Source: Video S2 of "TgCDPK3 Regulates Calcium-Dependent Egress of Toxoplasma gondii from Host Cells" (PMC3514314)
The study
The authors disrupted the TgCDPK3 gene in T. gondii tachyzoites (RH Δku80 strain, used as wild type) and compared knockout and wild-type parasites in growth, invasion, motility, microneme secretion and exit from human foreskin fibroblasts.

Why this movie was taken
It belongs to a live comparison of intracellular wild-type and knockout (ΔTgCDPK3) parasites, grown about 30 h in fibroblasts and treated with 8 µM calcium ionophore A23187. The caption says ΔTgCDPK3, but whether this file shows the knockout or its wild-type counterpart (Video S1) is uncertain; treat the genotype as unconfirmed. Single greyscale transmitted-light panel, no fluorescent marker. The printed clock runs from 00:00 to 03:00 (read as min:s) over 91 frames, about 2 s per frame (the methods state 3 s). Ionophore is added at about 30 s by the caption (25 s in the methods). No scale bar is described.

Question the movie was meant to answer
How do intracellular parasites behave after ionophore is added, do they move or change position relative to the host cell, and when?

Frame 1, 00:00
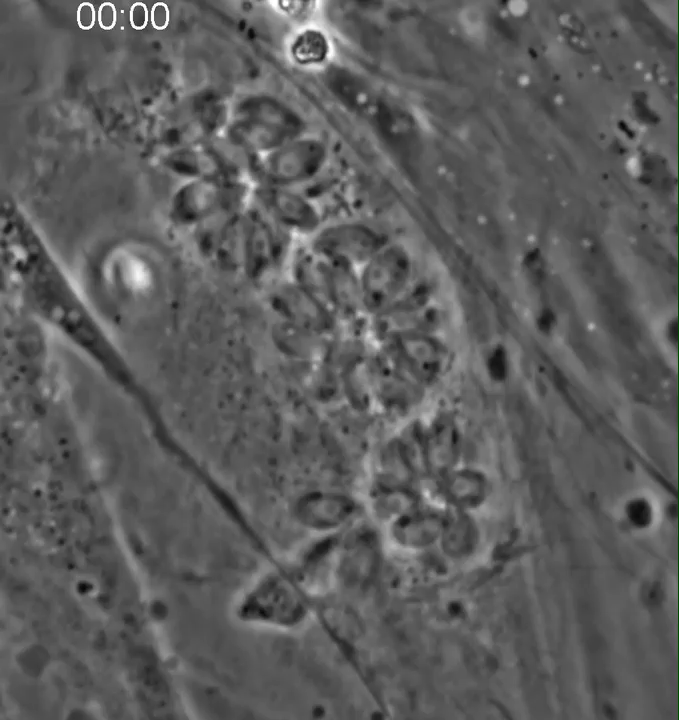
The system is a human fibroblast carrying *Toxoplasma* tachyzoites that have multiplied inside it. Each parasite enters within a parasitophorous vacuole and divides by building two daughters inside the mother. Offspring typically stay joined at their basal ends to a shared residual body, giving the rosettes seen here: plump, tapered parasites radiate from bright centres in three main clusters, with a few more parasites beside the lowest one. Pale rounded areas inside several cells are probably nuclei. The vacuole membranes are not clearly resolved, so I infer them from the tight grouping.

While replicating, tachyzoites normally keep their motility off. From other work, a rise in parasite calcium activates kinases including TgCDPK3, triggers microneme secretion (releasing adhesins and the perforin-like protein PLP1, which damages the vacuole membrane), and engages the actin-myosin motor that drives gliding out of the host. A23187 imposes that rise directly, so the experiment probes the steps downstream of calcium. If these parasites lack TgCDPK3, exit might be delayed or blocked, but the genotype is unconfirmed.

At 00:00, before ionophore, the parasites are in an intracellular, pre-egress state: the rosettes are intact and the surrounding host cell remains spread. One still frame cannot show whether any parasite is moving.

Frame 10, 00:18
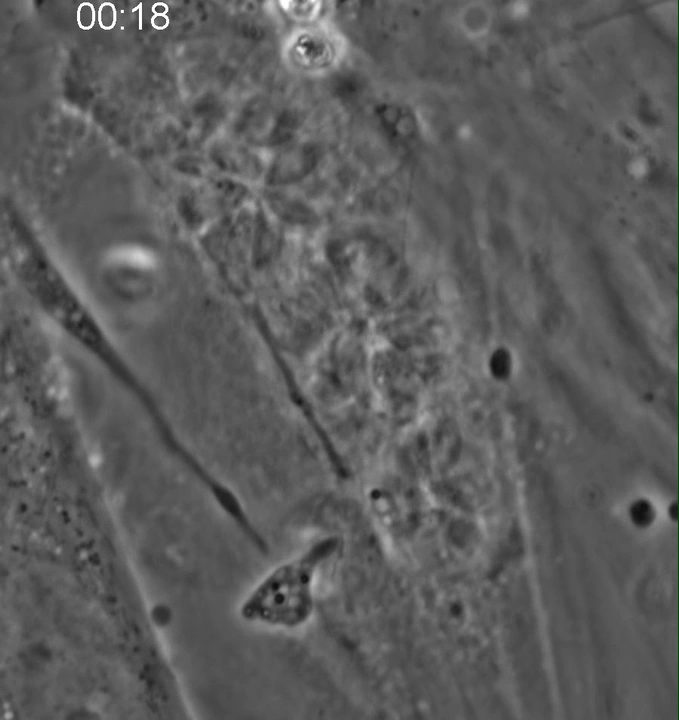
The parasites stay quiescent in their vacuoles, as expected before ionophore is due at about 25-30 s. Through 00:16, individual tachyzoites in the upper rosette keep their places and orientation around the shared centre, and the other clusters hold their positions. This supports the earlier inference that motility is off: none glides, and no rosette breaks apart. Sixteen seconds is short, though, so slow or occasional movement could be missed.

The parasites' sudden loss of sharp outline at 00:18 is best explained by a change of focal plane, since granules in uninfected fibroblasts fade too. It should not be read as vacuole lysis or parasite permeabilization. The slender dark process now distinct beside the rosettes is probably part of a fibroblast lying at another height, already faintly visible by 00:12, rather than a new outgrowth. The rosettes remain recognizable in place, giving an intracellular baseline for judging the calcium response.

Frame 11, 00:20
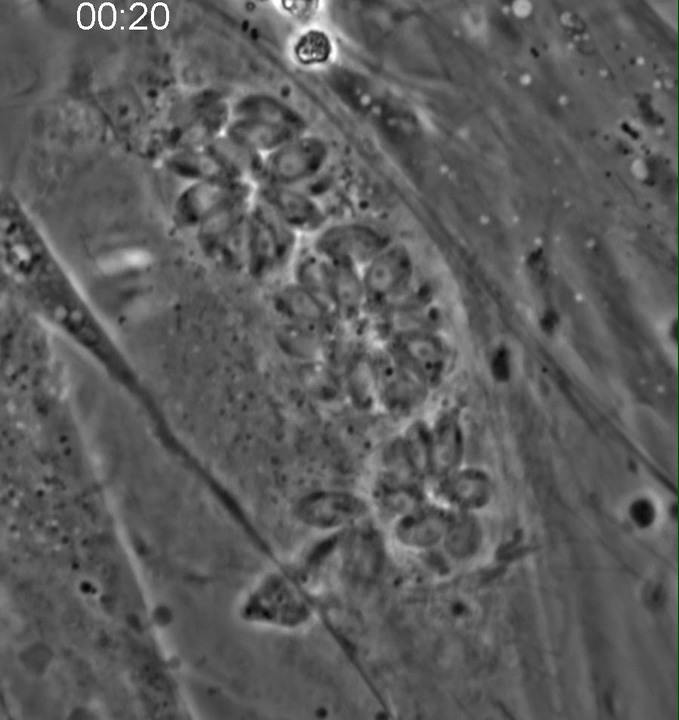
The tachyzoites are still intact and at rest in their vacuoles, about 5-10 s before ionophore is due. Their outlines are sharp again within 2 s, and the three rosettes and the parasites beside the lowest one are where they were before. A lysed vacuole or permeabilized parasite would not regain its shape and contrast this way, so this supports reading 00:18 as a focal shift. The slender process beside the rosettes has gone from view in the same step, far too fast for a cell to retract it, which fits a fibroblast process lying at another height.

Several parasites show a pale round body with a central spot, probably the nucleus and nucleolus. Their tapered bodies still converge on the bright centres, so they probably remain tethered to their residual bodies. None has turned, glided or left its rosette, so there is no sign yet that the motor has been engaged.

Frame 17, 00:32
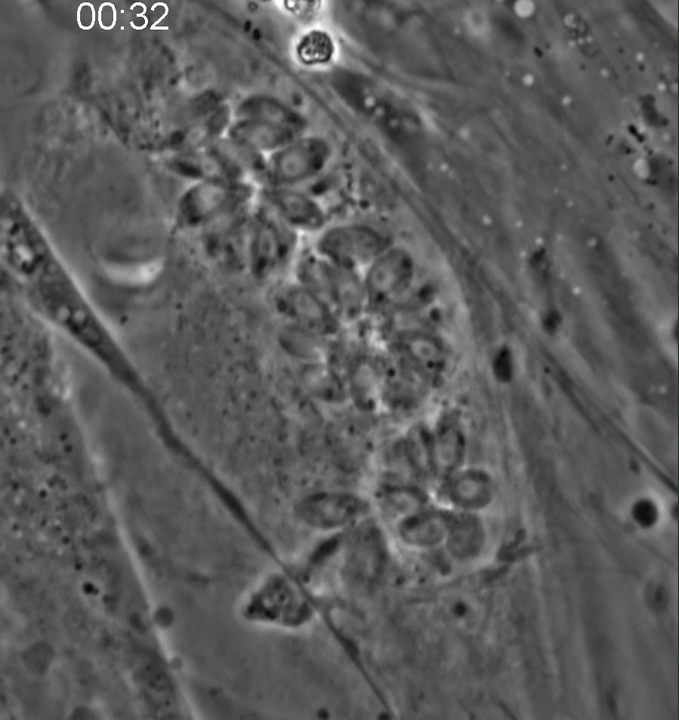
The tachyzoites are still at rest in their vacuoles at about the moment ionophore is due. All three rosettes keep their petal-like order around the bright centres, and the parasites beside the lowest one hold their places. None glides, twists free or loses its plump outline. A23187 has probably not entered the dish yet: illumination and focus are undisturbed through 00:32, whereas adding liquid would be expected to disturb one or both. Even once it arrives, the drug must first enter host and parasite membranes, and microneme secretion and early motor activation would be invisible here. With either genotype, a quiet spell at this point is unsurprising.

Only the bright, soft body beside the upper rosette reshapes, from a rounded spot at 00:00 to a band by 00:14 and a crescent now. It has been changing since the start, so ionophore is not the cause. It is most likely something loose floating out of focus above the host cell, and it does not look like an intracellular parasite.

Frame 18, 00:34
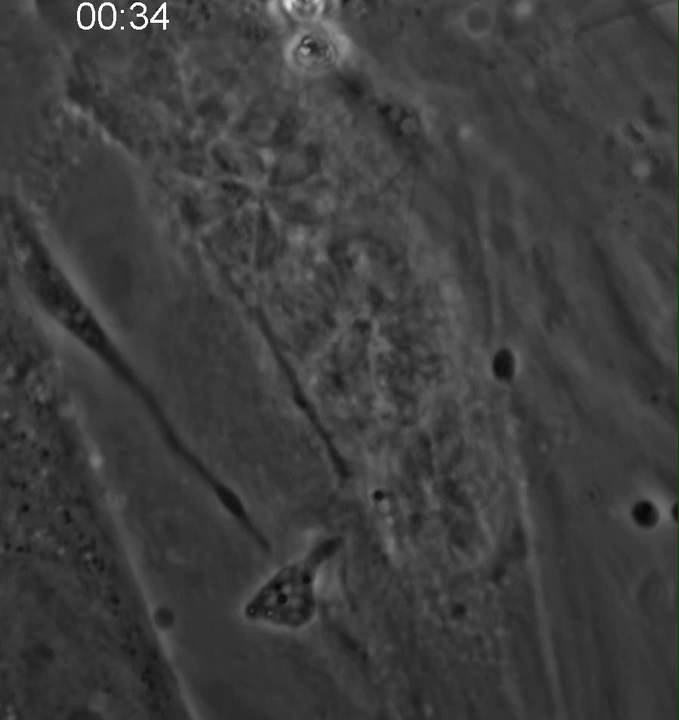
Ionophore is probably entering the dish now: illumination falls by about a third within one 2 s step, focus jumps, and the loose object that floated above the host cell is gone, as if liquid had just been added. The tachyzoites show no clear response. In the upper rosette they still radiate from the same centre, with no sign of gliding or exit. The middle and lower rosettes are too poorly resolved to judge.

Tachyzoites, host granules and neighbouring fibroblasts all lose detail together, so the disturbance explains this better than vacuole lysis or PLP1 damage. Calcium-driven actomyosin contraction could in principle make a fibroblast retract, and its long slender process does look shortened. However, it ended at the same place at 00:18, before any ionophore, when focus had shifted in the same way, so its far part has only left focus. The second process that bordered the rosettes at 00:18 is back as well, which again fits a higher focal plane rather than new growth.

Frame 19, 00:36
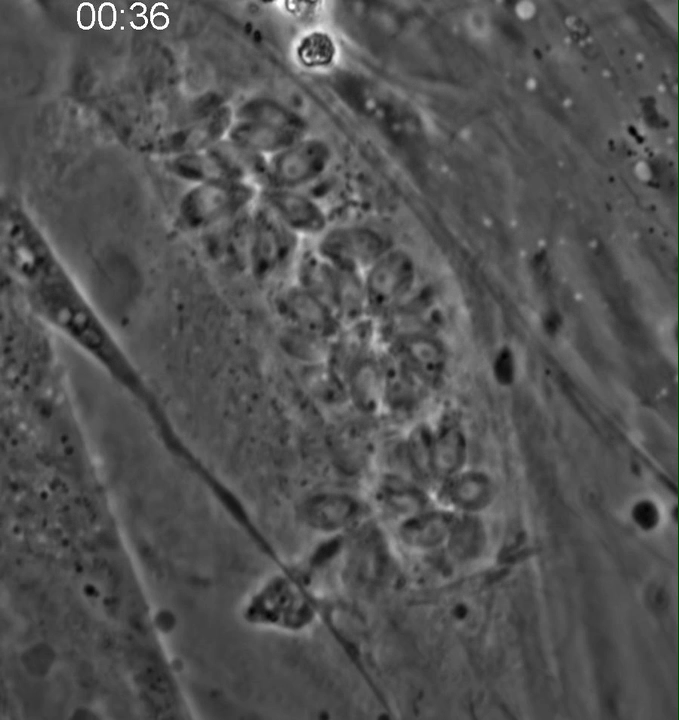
The tachyzoites are still gathered in intact rosettes about 2 s after ionophore probably went in at 00:34. Illumination has mostly recovered but settles about a tenth below its earlier level, as expected if liquid was added. With outlines sharp again, the middle and lower clusters can be judged too. Plump parasites still converge on their bright centres, and many show a pale probable nucleus with a central spot, so there is no visible vacuole collapse, parasite lysis or exit. None has clearly turned or glided, so the residual-body tethers probably still hold. So short a lag says nothing about wild type or knockout.

With the floating object gone, a smooth pale area with a dark spot shows beside the upper rosette, probably the host nucleus and its nucleolus. The neighbouring fibroblast's long process again runs its full former course past the lowest parasites, and the second process beside the rosettes vanishes as focus returns, so neither had retracted or grown.

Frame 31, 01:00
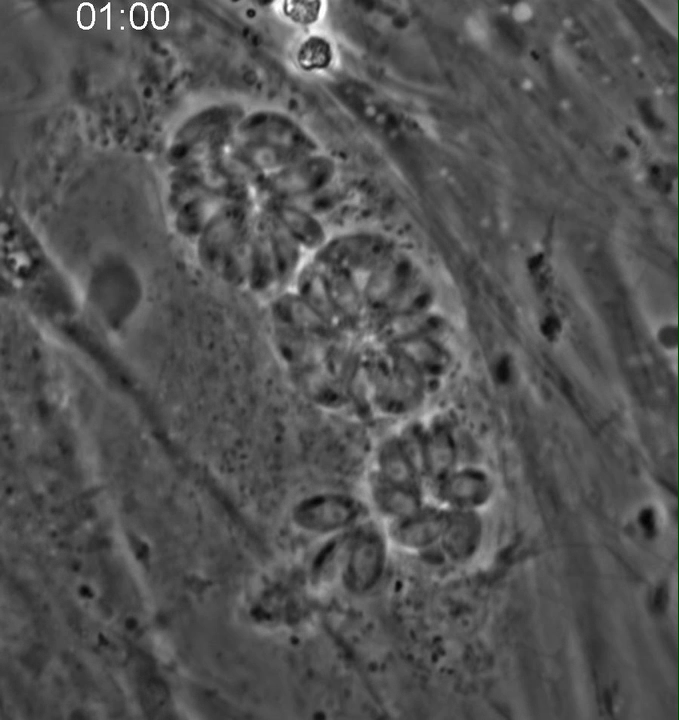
The tachyzoites remain intracellular and in rosettes about 26 s after ionophore probably went in at 00:34. None glides, leaves its group or crosses the host cytoplasm. Between 00:40 and 01:00 the same parasites keep converging on the same bright centres, so their basal tethers probably hold and no sustained motility has started. In other work, wild-type parasites commonly need longer than this to exit after A23187, so the delay does not yet reveal the genotype. Calcium may already be high, with micronemes secreting unseen.

A lower focal plane now shows each rosette filling a compact compartment with a smooth, scalloped edge, probably the vacuole membrane drawn closely over the parasites. This apparent tightening is not a clear response to ionophore: it appears by 00:40, partly reverses by 00:52-00:56 as the neighbouring fibroblast's process sharpens, then returns. The close boundary argues against gross vacuole collapse, but PLP1 pores could be present without showing.

The parasites beside the lowest rosette, at least three, converge on their own point and probably occupy a separate, smaller vacuole.

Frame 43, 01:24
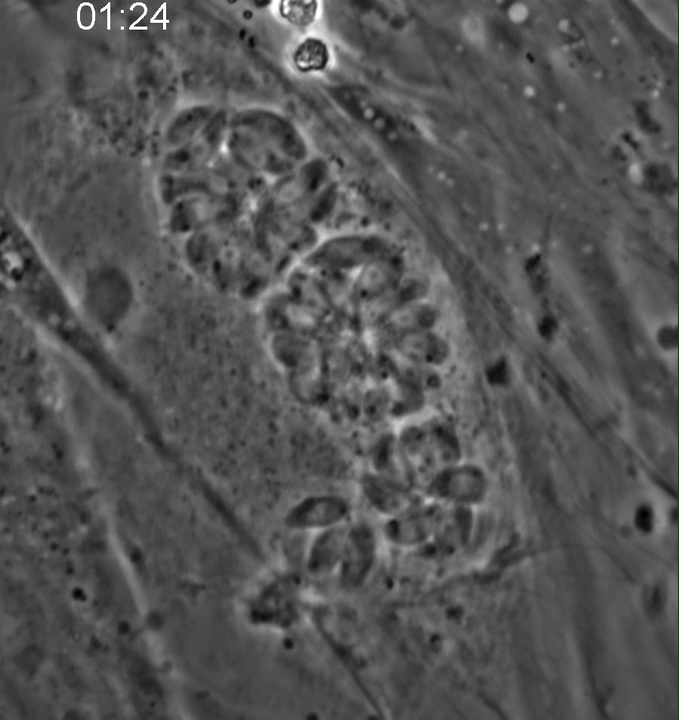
The tachyzoites are probably beginning to move within their vacuoles, about 40-50 s after ionophore probably went in at 00:34. Through 01:08 the rosettes keep their order. By 01:16-01:24 the lowest rosette has loosened, its parasites lying at new angles with its upper row rearranged. In the upper rosette, neat petals give way to crossing bodies, and one large parasite profile curves along the rim. The middle rosette becomes more lobed, its lower half losing its radial pattern.

A focal shift around 01:12 confuses part of this, but by 01:24 the neighbouring fibroblast's process is sharp again, as at 01:04, and the order has not come back. Uninfected fibroblasts keep their pattern over the same frames while all three rosettes change, so stage drift and focus are not the whole cause. Calcium has probably engaged the actomyosin motor, and parasites may be twisting against or loosening their basal tethers; passive vacuole relaxation after PLP1 damage is also possible.

None has left its group or crossed host cytoplasm. This is activation without exit, and does not settle the genotype.

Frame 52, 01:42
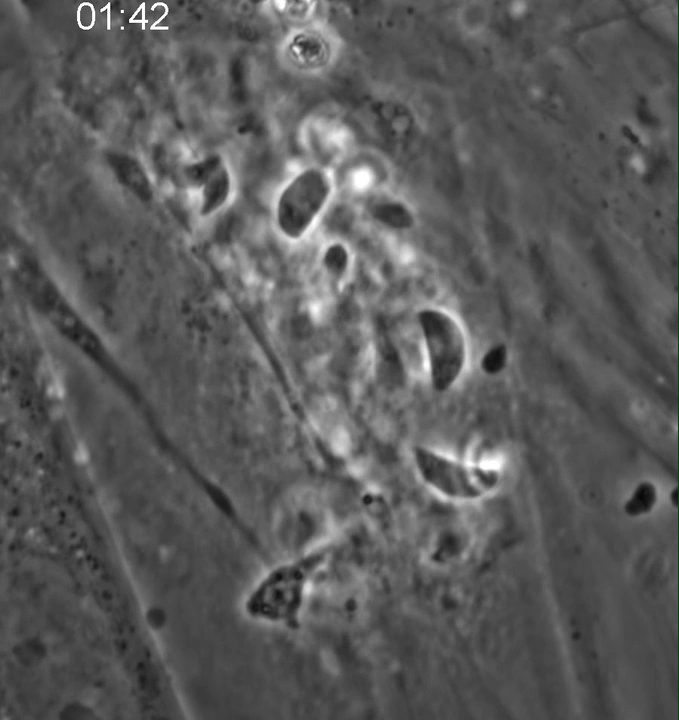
The tachyzoites are now egressing, about 56-68 s after ionophore probably went in at 00:34. The vacuoles break up in sequence. By 01:30 parasites spread past the upper rosette's former rim while the lowest groups loosen further. By 01:32 the upper rosette has scattered, yet the middle one keeps its radial order and is still faintly recognizable at 01:36. The first apparently free parasite emerges between the middle and lowest rosettes: a dark tip at 01:34 becomes a whole, strongly haloed spindle by 01:36. By 01:40-01:42 more separate crescents and ovals lie over and beside the former clusters.

Calcium-driven gliding has probably pulled parasites from their residual bodies and, aided by PLP1, through vacuole and host membranes, though neither rupture is visible. Passive lysis would not explain intact, curved bodies dispersing this fast. Focus has risen, bringing back the second fibroblast process, so stragglers may remain below.

In other work, more than 95% of wild-type vacuoles had lysed after 2 min in A23187, against under 5% in an egress mutant later traced to TgCDPK3 (PMC3510250). In the same paper's companion movies, the parasites filed as wild type (Video S1) and those captioned ΔTgCDPK3 in Video S3 both stay in their vacuoles for about 10 min. This exit is therefore probably wild type, with the S1 and S2 files exchanged.

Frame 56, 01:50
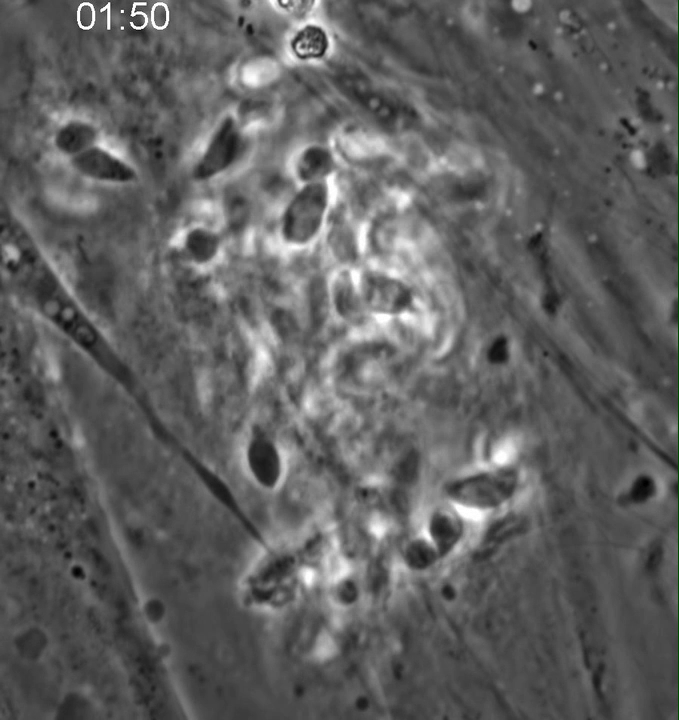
The tachyzoites continue to egress, now about 70-76 s after ionophore probably went in at 00:34, fanning outward mostly as intact, crescent or spindle-shaped bodies. The clearest travel is beside the former upper rosette, where parasites pass through a crowded chain at 01:46 and lie farther out, more separated, by 01:48-01:50. This fits active gliding better than passive release.

Several bodies now look pinched. One beside the old upper rosette lengthens through 01:44-01:46, then shows a rounded knob joined to an oval part at 01:48-01:50; a similar pair forms near the lowest group. These may be parasites squeezing through a tight opening in a host membrane, a constriction described in other work, but overlapping parasites could look the same.

Focus drops around 01:46, exposing several parasites still packed between the former upper and middle rosettes, confirming stragglers and partly inflating the apparent dispersal. By 01:50 that region is disordered, with no rosette re-formed. The host is still largely spread: its granular landmarks shift by little more than the whole field does, so contraction need not be driving exit.

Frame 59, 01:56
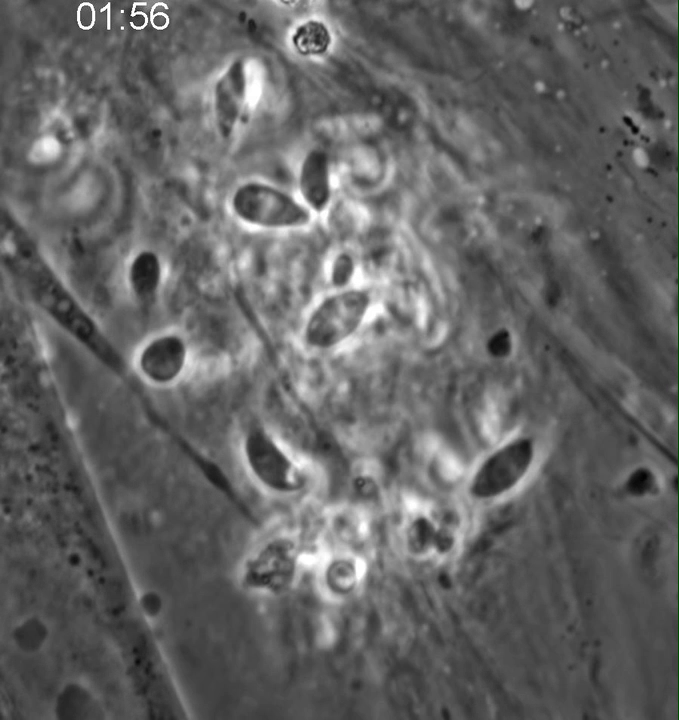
The tachyzoites are now mostly free bodies, gliding and reorienting separately about 76-82 s after ionophore probably went in at 00:34. The parasite beyond the upper rosette moves outward by roughly two-thirds of a body length in 6 s while turning upright, and two beside it swing from slender, pointed profiles at 01:52 to compact ovals by 01:56. They are probably tilting toward end-on, as in the twirling and helical gliding known from other work, rather than swelling. Others near the lowest group pivot with little travel, so some may still be attached or caught in host membrane.

The knobbed body beside the old upper rosette separates into two tapered parasites meeting at a point, so it was probably two touching or tethered cells rather than one squeezing through a pore. The lower pair blurs and stays unresolved.

The outermost pair fades at 01:52-01:54, so it has probably left focus, not lysed. Focus now lies above most of the centre, which shows blurred granular texture, so parasites may still be packed below it. The host may be starting to contract: the granular body beside the lowest parasites creeps toward the clusters about a fifth of a parasite length farther than distant cells move.

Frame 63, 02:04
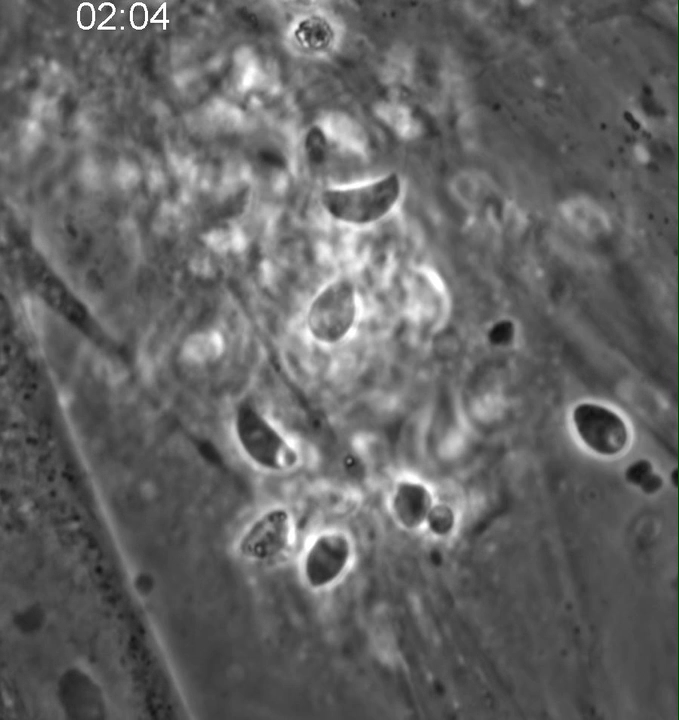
The tachyzoites keep leaving about 82-90 s after ionophore probably went in at 00:34, but unevenly: some travel while others stay put. The clearest traveller, beyond the lowest group, glides outward about one and a third body lengths in 8 s. It covers nearly half of that in the first 2 s, curving into a crescent, then slows and becomes a compact oval. It is probably rolling or tilting as helical gliding pauses; drifting cells would not reorient this way.

Near the former middle rosette, a small profile becomes a whole tapered parasite by 01:58, so it has probably risen or tilted from below. It seems to move outward behind another, pairing end to end at 02:00 before the two part, which argues against a single pinched cell. The parasites beside the long process and the outermost upper one vanish while others stay sharp, so they have probably left the focal plane.

Several lower parasites hold their sites on the host; one tips from end-on to oval, suggesting an active motor without travel, perhaps because it remains attached or trapped. The host beneath them is now contracting: the granular body beside the lowest parasites is drawn more than a third of a parasite length toward the clusters, carrying its neighbours, while distant cells barely move.

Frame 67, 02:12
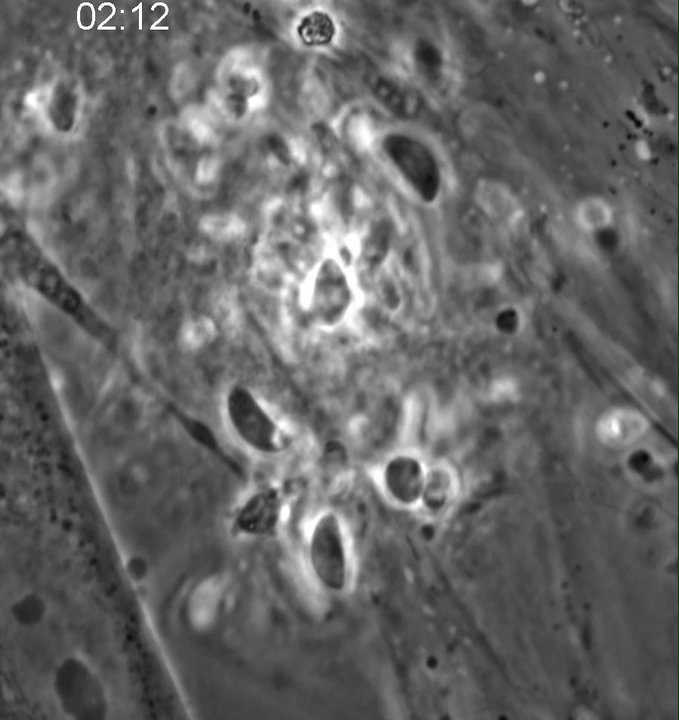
The tachyzoites are still motile about 90-98 s after ionophore probably went in at 00:34, some travelling while others turn in place. The crescent beside the former upper rosette glides outward nearly a body length by 02:10, its pointed end swinging steadily from sideways, through upright, to facing away from the cluster and then down its flank at 02:12. A curved body following its own arc like this suggests circular gliding driven by the actomyosin motor, not passive drift.

Another parasite, out of focus, emerges from the lowest group and moves outward about a body length, mostly by 02:08-02:10, then slows: the lower stragglers are still leaving. Its neighbour stays with the group but swings from an oblique oval to an upright spindle, so it is probably rolling or tilting while held. The outermost parasite shrinks to a round, bright profile by 02:08, probably tipping end-on or leaving focus; lysis is less likely.

The central parasite barely moves, perhaps trapped in host remnants. Lower focus at 02:12 reveals extra dark profiles, so these are not necessarily new arrivals. Host contraction continues: material beside the lowest parasites is drawn about another third of a parasite length toward the clusters, and the neighbouring fibroblast's process shortens past it.

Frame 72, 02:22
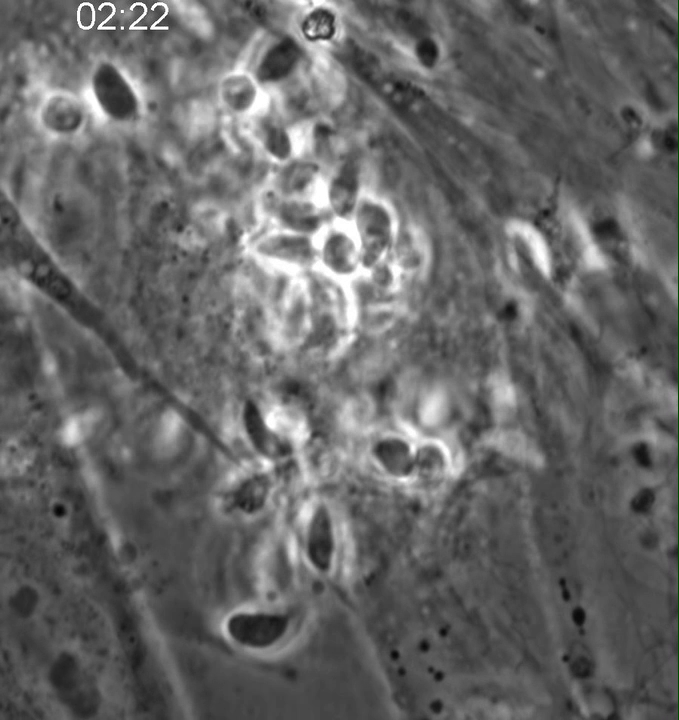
Egress is incomplete about 100-108 s after ionophore probably went in at 00:34: a group of tachyzoites remains behind while others keep gliding out. From 02:14 a lower focal plane shows at least six parasites near the former middle rosette, several still radiating like petals from a shared centre. They barely shift against one another through 02:22, so they are probably still held by residual-body tethers or remnants of vacuole membrane. They could not have regrouped in 2 s, so they were there all along, below the plane in focus.

Beyond the upper group, one parasite lingers until 02:18, then apparently glides outward about a body length by 02:22, blurring on the way. Such stop-start travel fits the motor engaging productively only in bouts. Below the lowest group, another tips end-on at 02:16, then settles into a flat crescent by 02:22 with little net travel, probably making contact along its side.

All parasites met the same ionophore, so exit differs in timing or release between vacuoles. A delay of well under a minute relative to the first leavers does not point to the knockout: in the companion movies that show the delayed phenotype, whole vacuoles stay occupied for about 10 min. Host contraction still draws the lower parasites slowly toward this group.

